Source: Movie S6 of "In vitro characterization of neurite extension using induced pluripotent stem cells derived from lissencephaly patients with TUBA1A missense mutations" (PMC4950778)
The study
The authors make induced pluripotent stem cells (iPSCs) from two lissencephaly patients with different alpha-tubulin (TUBA1A) missense mutations, turn them into neural progenitor cells grown as neurospheres, and compare their differentiation in culture with that of control cells.

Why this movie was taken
It shows cells from Patient B (heterozygous p.R264C; clone not stated) in the glia-supported assay; companion movies show control and Patient A cells. EGFP-labelled progenitors (2,500) and cells of the human glial line GDC90 (7,500) were re-aggregated into a sphere and plated on Matrigel in differentiation medium. Green is EGFP, carried only by the iPSC-derived cells and their processes; the glia are not seen in this channel. Single panel, widefield live imaging (IncuCyte), one frame every 4 h; the printed clock runs from day 0, 0:00 to day 7, 0:00. Scale bar 300 µm.

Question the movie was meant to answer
How do the EGFP-labelled Patient B cells, their processes and their cell bodies behave over time around the plated sphere?

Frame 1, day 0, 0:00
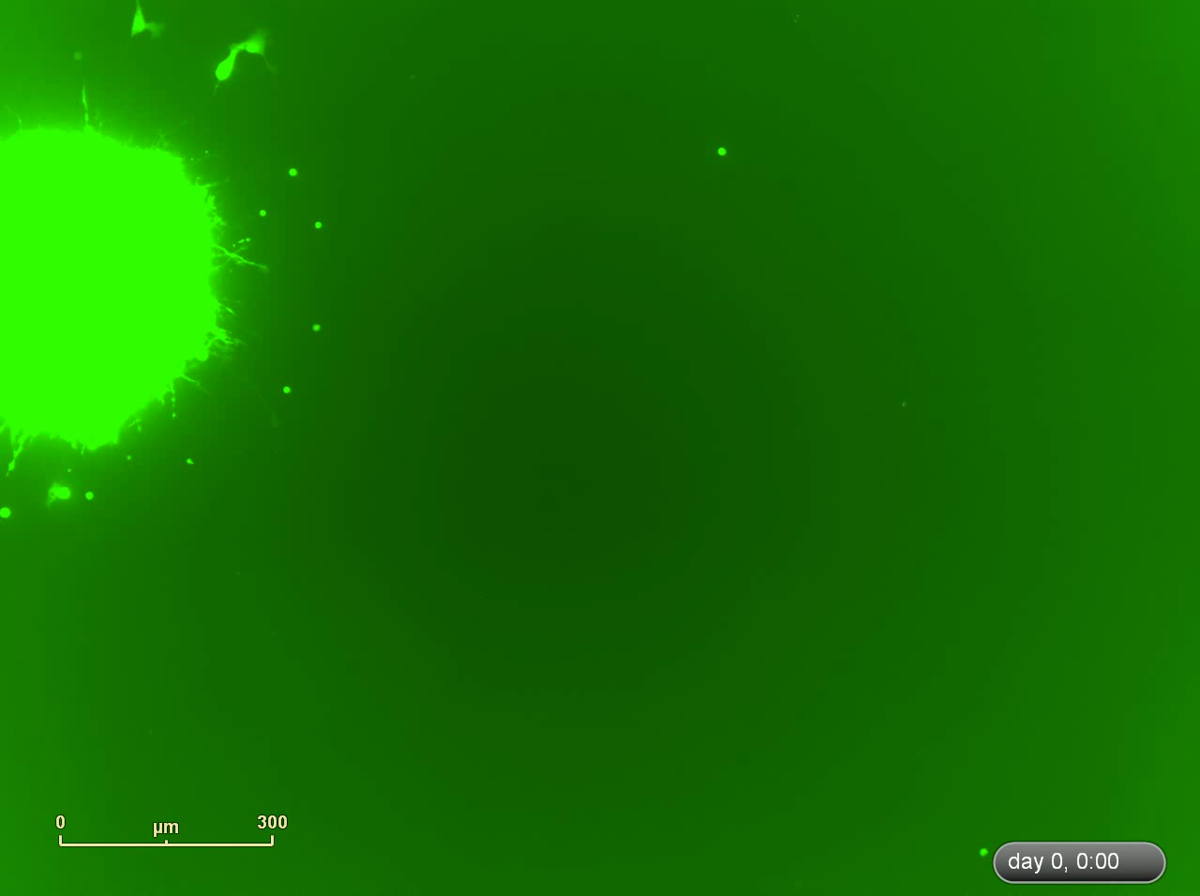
The sphere is a mixed aggregate in which EGFP-labelled Patient B neural progenitors are outnumbered three to one by unlabelled GDC90 glia. After plating on Matrigel, such progenitors normally adhere through integrins to the laminin-rich matrix, differentiate and send out neurites. Actin-driven growth cones lead these neurites, and microtubules of alpha/beta-tubulin fill the shaft and carry supplies. Microtubules also couple the nucleus to the leading process when a cell body migrates, and glia can offer both trophic support and a surface to travel on. Half of this patient's TUBA1A alleles encode p.R264C; in other work this substitution impairs tubulin folding and heterodimer assembly, so the supply or quality of microtubules may be limiting. The movie can test process extension and cell-body movement separately.

At day 0 the sphere has already attached and begun sprouting: it is about 450 µm across, and short, partly branched processes fringe its edge, mostly tens of micrometres long and reaching roughly 70 µm. Nearly all labelled cell bodies are still inside, where EGFP is too saturated to resolve them. A few process-bearing cells lie outside, probably shed at plating. The small round bodies lack processes and are probably detached or dying cells. The matrix beyond is essentially uncolonised; any invisible glia there cannot be judged.

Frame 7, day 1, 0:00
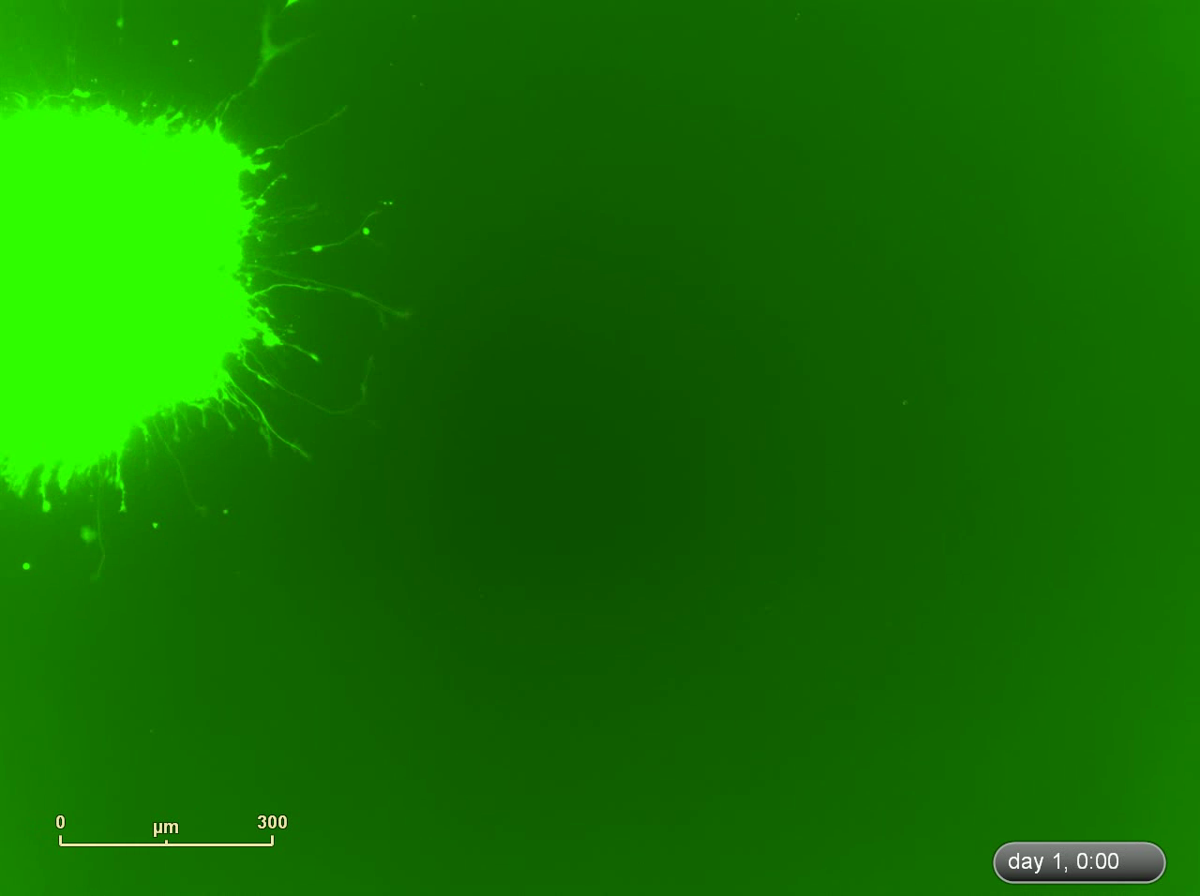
Over this first day the Patient B cells shift from sprouting to sustained neurite elongation, so the mutation does not prevent early outgrowth. The fringe lengthens only modestly through about 12 h; the longest processes then speed up, reaching roughly 220 µm beyond the sphere by 20 h. One gains about 90 µm in 4 h, then nearly stalls, while a neighbour's tip bends and seems to branch. Such stop-and-go growth and turning fit growth cones testing the matrix, or perhaps unseen glia, while microtubules consolidate the shafts behind them.

The sphere's edge also advances some 30–50 µm, probably as cells flatten and crawl out together, although saturation may exaggerate this. Most labelled somata still appear to be inside. A small spindle-shaped swelling moves outward along one process, about 45 µm in the last 4 h; it may be a migrating soma or a varicosity. The free round bodies drift and disappear without growing processes, supporting the view that they are detached.

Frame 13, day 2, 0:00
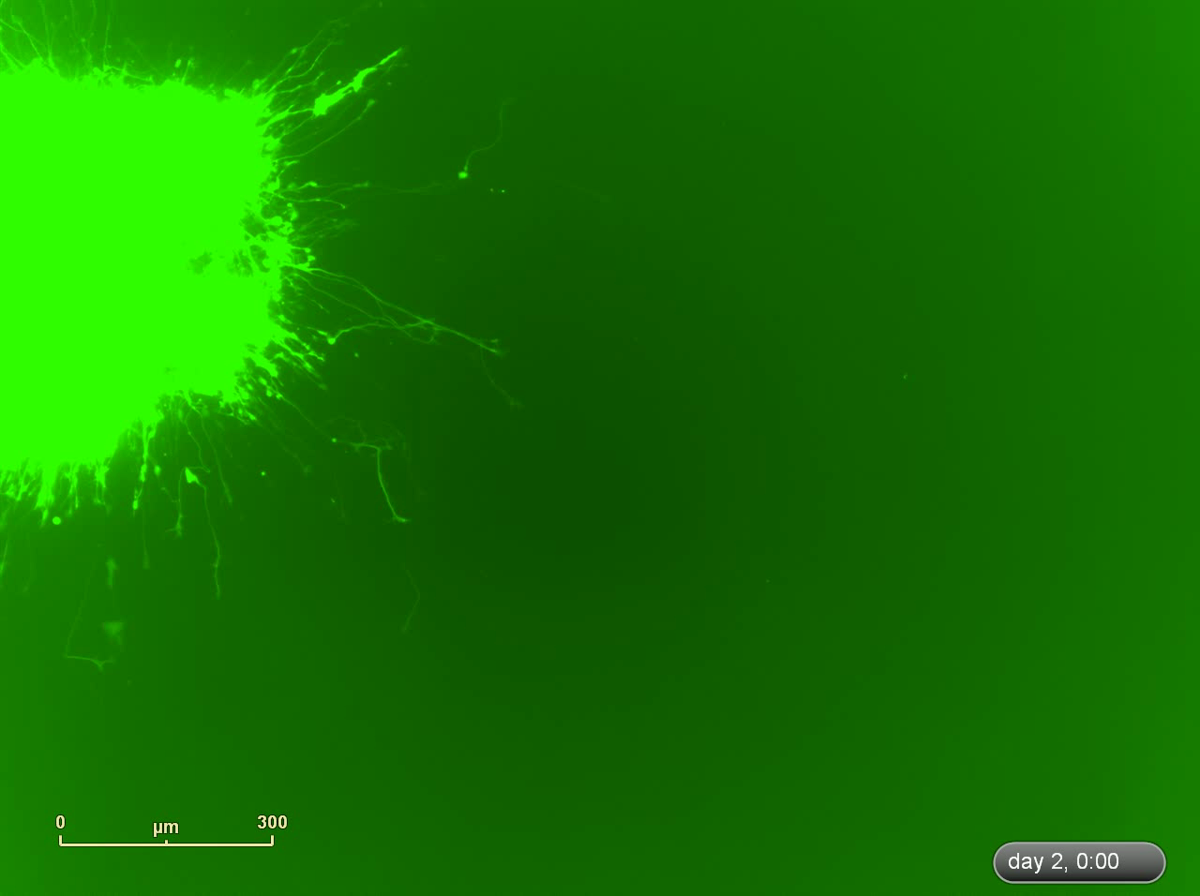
The Patient B cells now add cell-body migration to neurite growth. The spindle-shaped swelling is best read as a migrating soma: it keeps moving outward, roughly 200 µm in 24 h at an uneven pace, behind a long leading process that bends and shifts direction. Uneven advance fits nuclear pulling along the leading process, which depends on microtubules, so R264C does not abolish migration in this cell. Other bright bodies emerge at the margin, but most labelled somata still seem to remain in the sphere.

The longest neurites reach about 300 µm beyond the edge. One gained most of its length by 12 h and then stalled, while neighbouring processes converged on its course, probably fasciculating or sharing unseen glia. Another forked, extended again, then pulled back about 40 µm and became kinked, so growth remains reversible. The aggregate's edge spreads by some 50 µm on the open side and darker gaps open behind it, suggesting that its labelled cells are loosening and thinning there.

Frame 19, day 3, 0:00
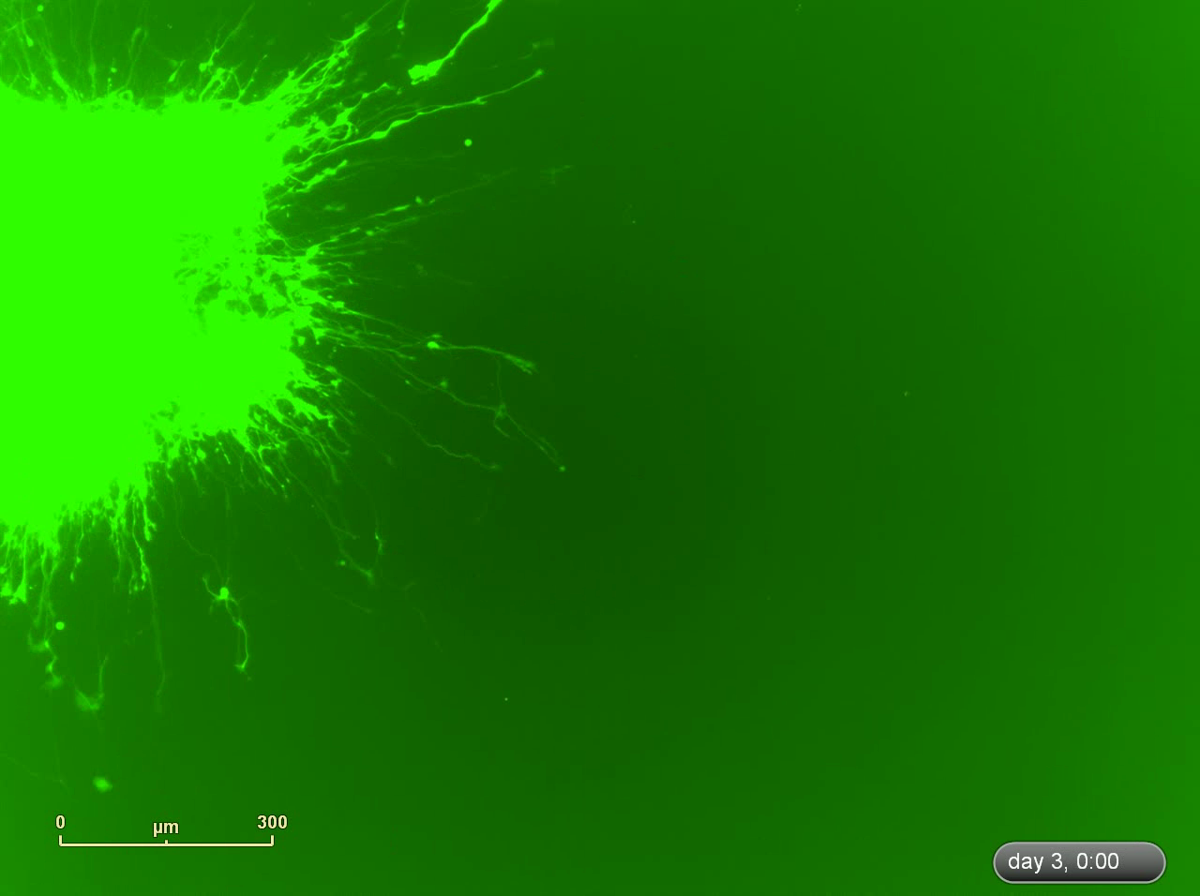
The Patient B cells now leave the sphere in greater numbers, and individual somata start to behave differently. The migrating soma followed earlier nearly stops: it stays within about 30 µm of its starting place through 16 h behind a fading leading process, then can no longer be followed with certainty. A different, larger bright cell at the upper corner rounds up and withdraws its leading process by 8 h, rebuilds it by 12 h and moves on, ending about 150 µm farther out. A cell body on the sphere's lower side travels a similar distance, mostly in the first 8 h, then slows while its process loops and branches. This alternation fits repeated cycles of leading-process exploration and microtubule-dependent nuclear pulling. R264C therefore permits migration in more than one cell, though any loss of efficiency needs the control movie.

Elongated bodies and bright processes align in radial streams at the upper corner, probably using one another or unseen glia as tracks. The margin opens into a looser meshwork and its lower edge advances unevenly, by about 15–65 µm, while much of the EGFP remains in the saturated core. Several neurites now reach about 400 µm, while an equally long one extends early and later largely fades, through retraction, thinning or loss of focus.

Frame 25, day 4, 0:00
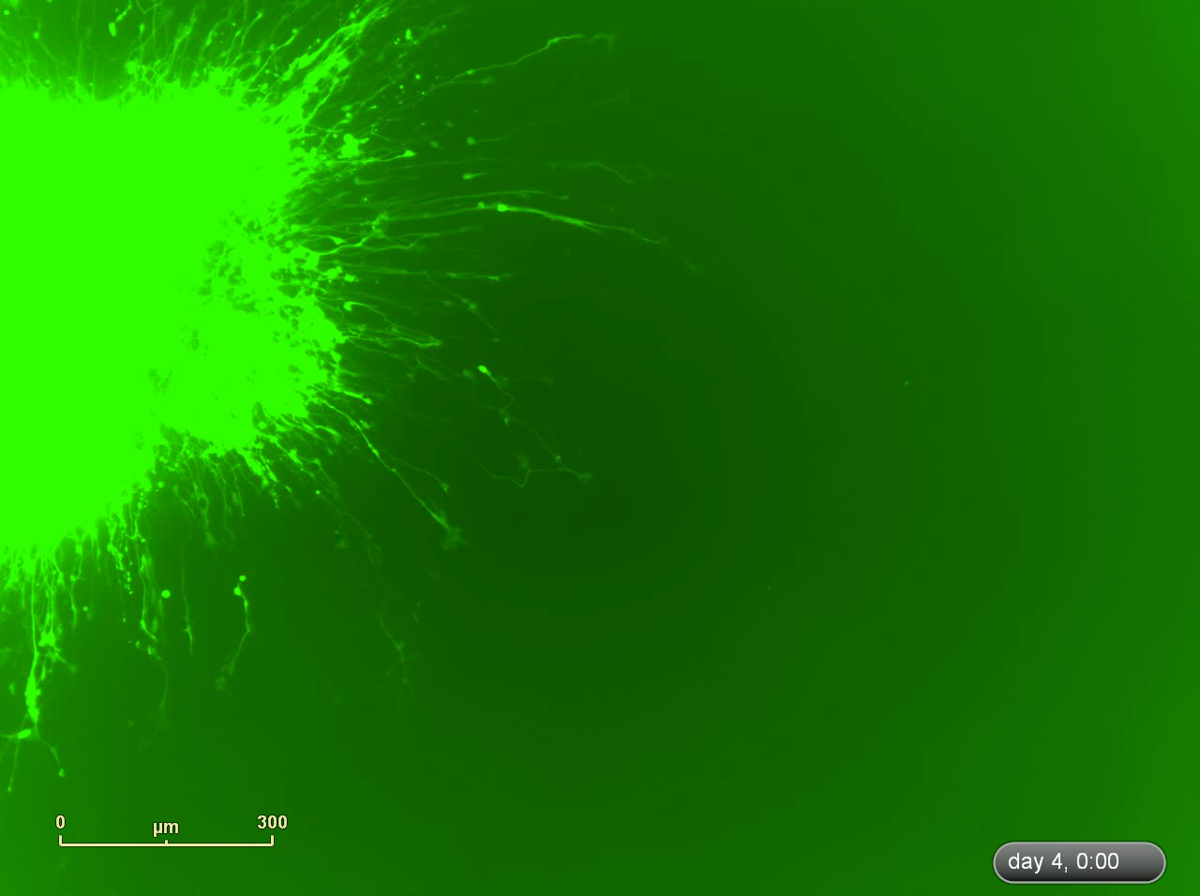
The Patient B cells keep leaving and extending, but individual fates now diverge. On the open side, a spindle-shaped soma comes clear of the fringe late in the interval and advances roughly 60–70 µm in the last 4 h behind a long leading process. Processes there now reach about 500 µm, so R264C still permits both elongation and bursts of soma movement. Another soma on that side gains about 80 µm, pausing midway, while the tracked lower-side soma makes almost no net progress.

The bright cell at the upper corner loses its thick leading process within 4 h, becomes compact, then gives way to scattered round beads by 20 h. This suggests death and fragmentation; one cell cannot tie it to the mutation. Below the sphere, bodies line up in a radial string, perhaps a chain following shared processes or unseen glia. The aggregate's margin advances unevenly, by about 25–60 µm, while its saturated core still holds most of the EGFP.

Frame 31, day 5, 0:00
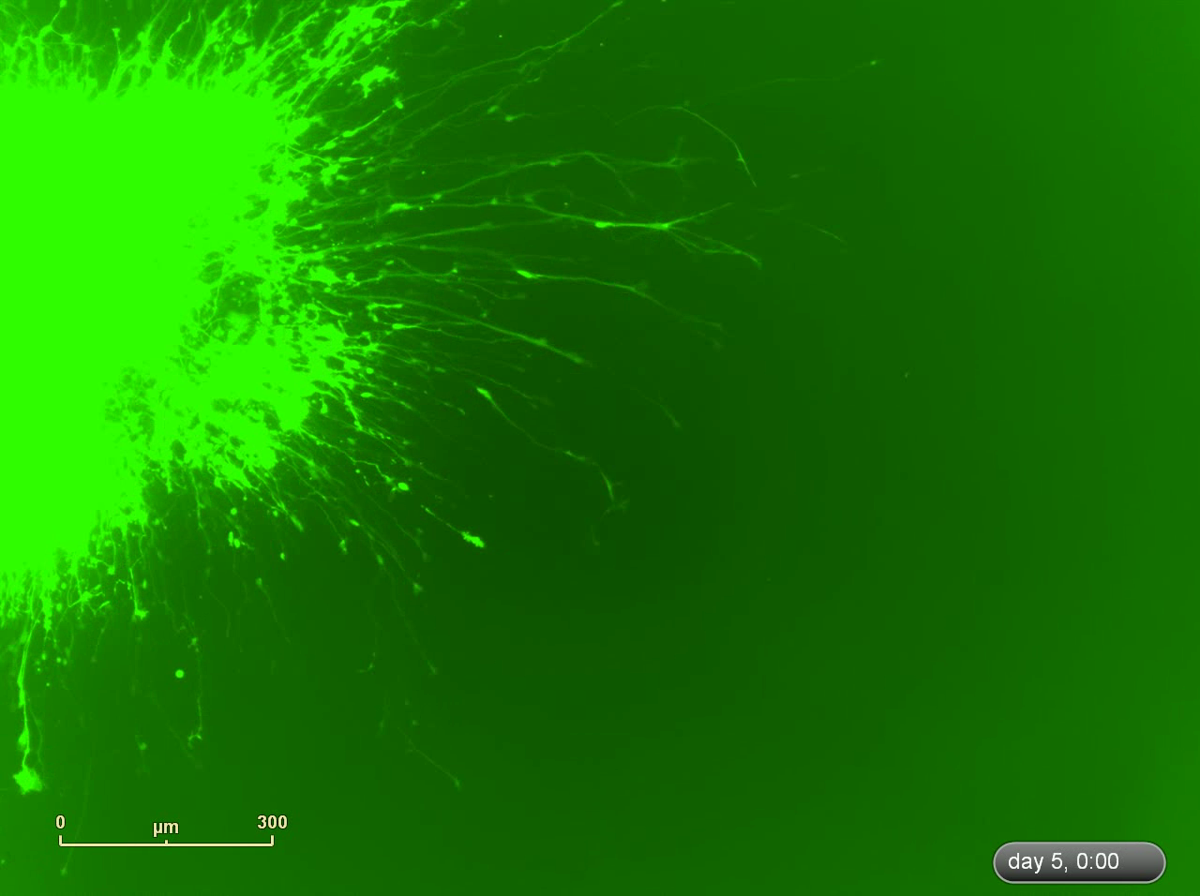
The Patient B cells now send out their longest processes so far, and more somata follow them. Faint processes on the open side reach about 700–780 µm, so R264C permits very long neurites here. The leading soma gains about 140 µm net behind a process that forks toward its tip. It barely moves at first, then steps forward about 40 µm by 8 h. From 12 to 20 h two compact bodies sit on its process, roughly 15–40 µm apart, with the front one almost still; at 24 h a single elongated body lies nearly 50 µm ahead. In migrating neurons a swelling of the proximal leading process precedes each advance of the soma (PMC7490296), so this could be a nucleus catching up with such a swelling. Two neighbouring somata would look the same.

Other cells show that process activity need not move the soma. One stays nearly in place while its leading process fades and is then rebuilt. On the lower side, a long process gives way around 12 h to a bright compact body near its former tip, probably a soma that moved up. It rounds up, then shifts back about 50 µm, suggesting reversed or lost traction.

The margin loosens further into separate radial spindles. The chain below the sphere becomes a cable with a cluster at its tip, advancing about 65 µm.

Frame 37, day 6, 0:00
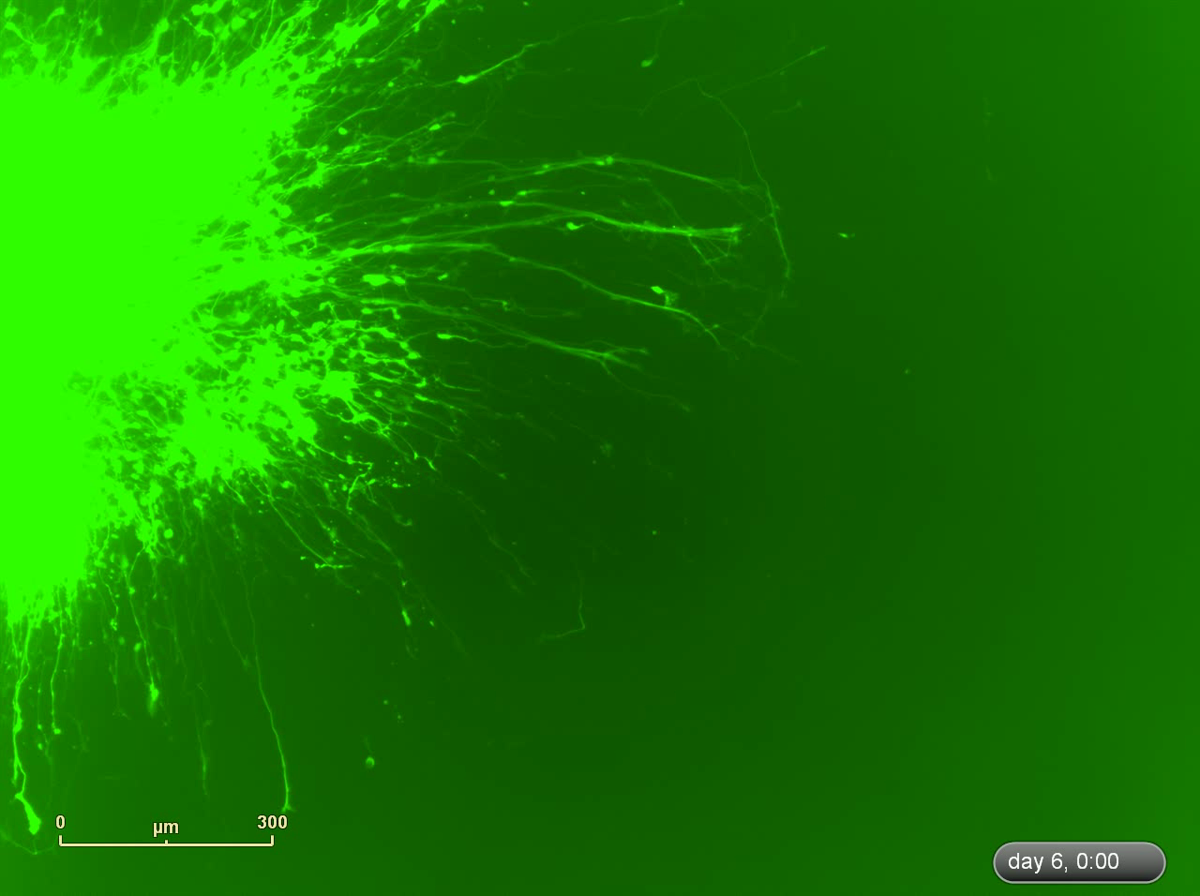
The Patient B outgrowth is now consolidating and turning over more than expanding: its longest clear process pulls back about 75 µm and a fainter, farther tip shows only around 8–12 h, while processes nearer the sphere thicken, probably by fasciculation. Soma movement remains episodic. On the open side, one soma gains roughly 180 µm, mostly by 16 h, then pauses, whereas the former leader slips back about 40 µm although its splayed process persists. A process thus does not guarantee forward nuclear movement.

Growth cones still elongate. A lower-side process gains about 130 µm between 12 and 16 h, then slows, and a distal process lengthens around the outgrowth rather than radially, perhaps following unseen glia.

Losses are clear too. The rounded lower-side body withdraws over 100 µm toward the sphere and breaks into beads by 16–20 h, suggesting traction failure followed by death. A neighbouring soma loses its long process within 4 h and itself slips back toward the sphere. The far end of that process, or a small cell on it, stays behind, rounds up by 12 h and shrinks, as if cut off. Neither loss can be tied to R264C without controls. The margin loosens into looping, beaded cells, while the chain below advances about 65 µm.

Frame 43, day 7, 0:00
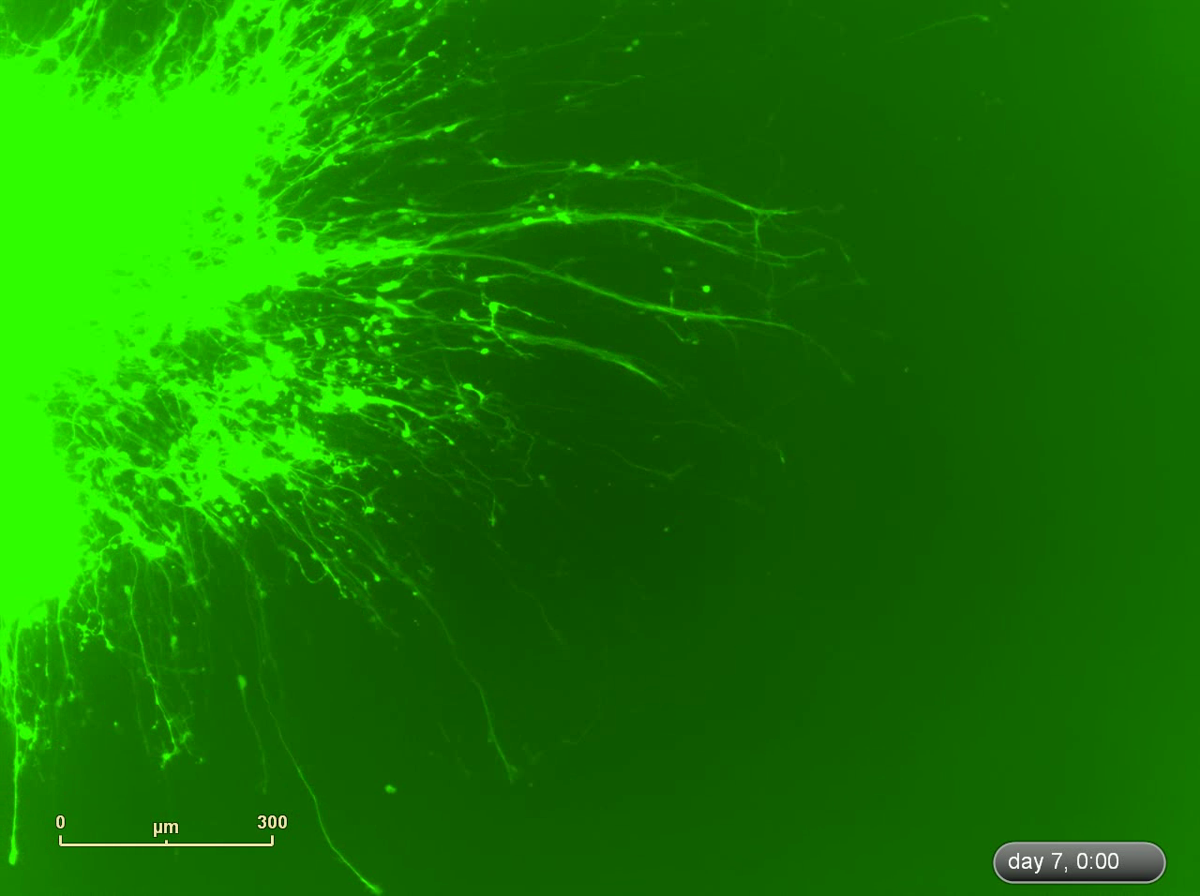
The Patient B outgrowth renews its radial advance while remodelling nearer the sphere. Cells and processes on the open side gather into a thick cable whose distal fibres lengthen by over 100 µm, probably through fasciculation and movement along shared tracks or unseen glia. Gaps and round bodies appear beside it, suggesting loosening and perhaps some death. Distal fibres on a neighbouring bundle gain about 180 µm, and a slender process toward the lower open side grows about 340 µm in 12 h, up to roughly 40 µm/h, so R264C still permits fast elongation this late.

Growth remains reversible. That slender process pauses, then loses about 150 µm between 16 and 20 h. The circumferential process curls onward until about 12–16 h, then largely disappears by 20 h. A lower-side process reaches the field's edge by 8 h, pulls back, then regrows along a new course. The chain below retreats about 45 µm by 8 h, then advances about 90 µm behind a slender tip.

The soma that gained roughly 180 µm the day before becomes a small round body by 8 h and moves only about 45 µm afterward, although its neighbouring bundle persists, again separating soma movement from process maintenance. The earlier leader stays in place on its own bundle. Reduced efficiency still requires comparison with controls.

